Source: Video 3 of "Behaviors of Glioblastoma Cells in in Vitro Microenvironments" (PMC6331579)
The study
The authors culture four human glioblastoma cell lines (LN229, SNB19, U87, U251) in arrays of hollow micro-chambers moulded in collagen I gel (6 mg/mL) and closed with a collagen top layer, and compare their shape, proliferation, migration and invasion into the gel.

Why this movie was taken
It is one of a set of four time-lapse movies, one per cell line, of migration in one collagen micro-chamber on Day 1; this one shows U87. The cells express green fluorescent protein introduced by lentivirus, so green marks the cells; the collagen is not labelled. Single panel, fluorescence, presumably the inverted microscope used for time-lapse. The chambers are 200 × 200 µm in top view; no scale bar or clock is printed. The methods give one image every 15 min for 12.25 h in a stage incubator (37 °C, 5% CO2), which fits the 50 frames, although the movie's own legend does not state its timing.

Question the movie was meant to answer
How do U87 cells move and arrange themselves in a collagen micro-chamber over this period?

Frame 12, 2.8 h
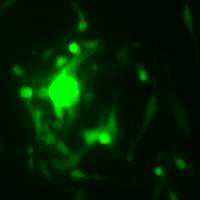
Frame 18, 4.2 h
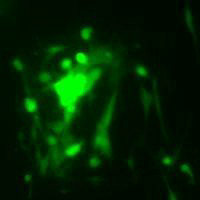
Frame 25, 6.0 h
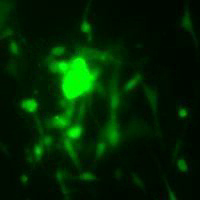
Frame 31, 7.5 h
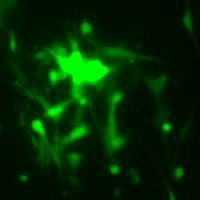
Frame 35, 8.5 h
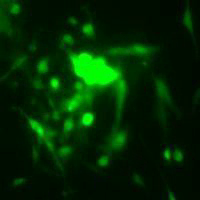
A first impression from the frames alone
One U87 cell probes outward along the same axis three times and retracts each time without its body leaving. Seen: the cell extends a thin process straight away from the chamber at about 2.2-3.0 h, 5.2-6.5 h and 8.8-11.0 h. Between these bouts, at about 3.5-4.8 h, 7.2-8.5 h and 11.5-12.2 h, it is compact or round with little or no process. The cell body hardly shifts after the early field drift. The last process is the longest-lived and looks beaded at 9.5-11.0 h, then is gone by 11.5 h. The notes mention only single episodes, not the repeat. Established: cells on collagen alternate actin-driven protrusion with myosin-driven retraction. Inference: the common axis suggests the cell re-uses a local track, such as aligned collagen, a slit between lid and wall or a trail left by an earlier process. The roughly 3-4 h spacing could be a protrusion-contraction cycle or failed invasion attempts. Three cycles in one cell cannot establish a rhythm.

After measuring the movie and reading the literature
One tumour cell reaches outward three times, retracting
One human brain-tumour cell beside a hole in a collagen gel put out a long arm away from the hole three times in about nine hours and pulled it back each time; the last two arms followed nearly the same line, but the main first arm did not.

What cannot be tested here comes first: the collagen is invisible, there is no drug treatment, no second U87 chamber time-lapse, and only one cell was followed fully. Cause, track and rhythm are therefore open.

A single U87 cell sits just outside the upper wall of the chamber. The first reader saw it reach outward three times along one axis and withdraw without leaving. The reaches are real and belong to one cell, visible without a gap from frame 10 to 50. They run at about 2.25-3.0, 5.0-7.0 and 8.5-11.25 h, and 3 of 3 are withdrawn. The process extends some 37 to at least 50 um from the body centre; the later two are cut by the image edge (scale).

Could the process simply leave focus? The light says no. The body dims when the process is out and brightens when it goes (Spearman -0.81; frame-to-frame -0.62), although conservation is only approximate. The first two bouts shorten over several frames; the third collapses about 26 um within one interval.

Two parts of the description need correcting. Only the second and third processes share an image line, 1 of 2 successive pairs. The main first process lies about 12-26 um to the left, and the second and third each start off the line. One measurement favours the reader: a short fork of the first process does lie on it. Nor is the body quite still. It falls inward after all three bouts, but moves outward with a new bout only once in two chances, and the raw correlation is null (-0.08). Short processes also point sideways or inward.

The best reading is ordinary protrusion and retraction by a weakly anchored cell, biased outward; adhesion and contraction are inferred. Track re-use remains possible for one pair. Two intervals, about 2.75 and 3.5 h, cannot show a rhythm.

None of five other movies repeats it, four being time-lapses viewed mostly on sampled frames. Another isolated U87 cell in this movie elongates twice in a similar direction, more weakly.

I found nothing in the paper on retraction or repeats; several supplementary U87 stills were read by caption only. Extend-retract-extend behaviour of long protrusions in collagen is already described for carcinoma spheroids (PMC10605924), and footprint-guided return for MDCK cells (PMC8257581). This is one clear example of a known behaviour. It suggests that daily snapshots of protrusion length can miss processes that come and go within hours.

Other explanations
1. Re-use of a local track (aligned fibres, lid-gel slit, trail of an earlier process): about 0.12, and only for 1 of 2 pairs of bouts. For: x=86-89 versus 88-90 at rows 3-9; bout 1's short right fork also at x=87. Against: bout 1's main process and the starts of bouts 2 and 3 lie off that line; collagen is not imaged; the authors report no crack between lid and gel, though in other chambers.
2. Intrinsic 3-4 h rhythm: not established. Onsets near 2.25, 5.0 and 8.5 h give two intervals, about 2.75 and 3.5 h; bout durations about 0.75, 2 and 2.75 h also differ.
3. Process always present but out of focus: under 0.05; body light rises as the process goes, and shortening is graded in bouts 1 and 2. Bout 3's one-frame loss alone would be weaker evidence.
4. A different cell in each bout: under 0.03; continuous 15-min track, though neighbours at frames 32-35 come within about 11 px and add to the measured light. The bright node in bout 3 could be a small second cell on the process (about 0.1); it vanishes with the process as the body brightens.
5. Compression or drift artefact: blocky coding is visible, but signals are several times the between-bout level; drift shifts position, not shape.

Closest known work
Nearest opened: PMC10605924 (passages). Cancer cells in basement-membrane-coated spheroids in collagen extend 30-100 um protrusions that extend and retract at about 21-25 um/h, followed by new extensions, with myosin II-dependent pulling. Same: length scale and retract-then-extend-again before body invasion. Differs: a spheroid with basement membrane; no same-line re-use in the passages read; our bout 3 collapse is several times faster. Left as new: only the cell type and chamber setting, plus one untested same-line pair. It cites Starke 2013, 'filopod-mediated extension-relaxation cycles' of melanoma cells in collagen; the title fits closely, not opened, so it is a lead that may lower novelty further.
PMC8257581 (opened): MDCK cells leave footprints and oscillate within visited ground; related to trail re-use, but whole-cell migration on micropatterns.
PMC13606977 (opened): glioblastoma-derived cells on fibronectin/laminin, model of protrusion elongation and retraction; 2D, no same-axis repeats in passages read.
PMC8942371, PMC10724141 (abstracts only): Rac/Rho control of protrusion-retraction cycles.

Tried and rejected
First polar-kymograph angle estimate was biased by averaging near the body and by neighbours at +-48 deg; replaced by ridge tracing and image-frame ridge position. A debris speck as drift fiducial failed, as the tracker jumped to other objects after about frame 11; the upper-right cell is cut by the frame, so a weak fiducial. Coupling of body position to process signal: raw -0.08, p=0.60, so not claimed. Control cells: the lower-left isolated U87 cell elongates at frames 34-35 and again near 43-46 with similar orientation (about -65 to -71 deg; aspect 1.8-2.1, then 1.2-1.6), so repeat elongation may not be unique; the lower-right track lost its cell in many frames and was not used. Rhythm analysis was not attempted with two intervals.

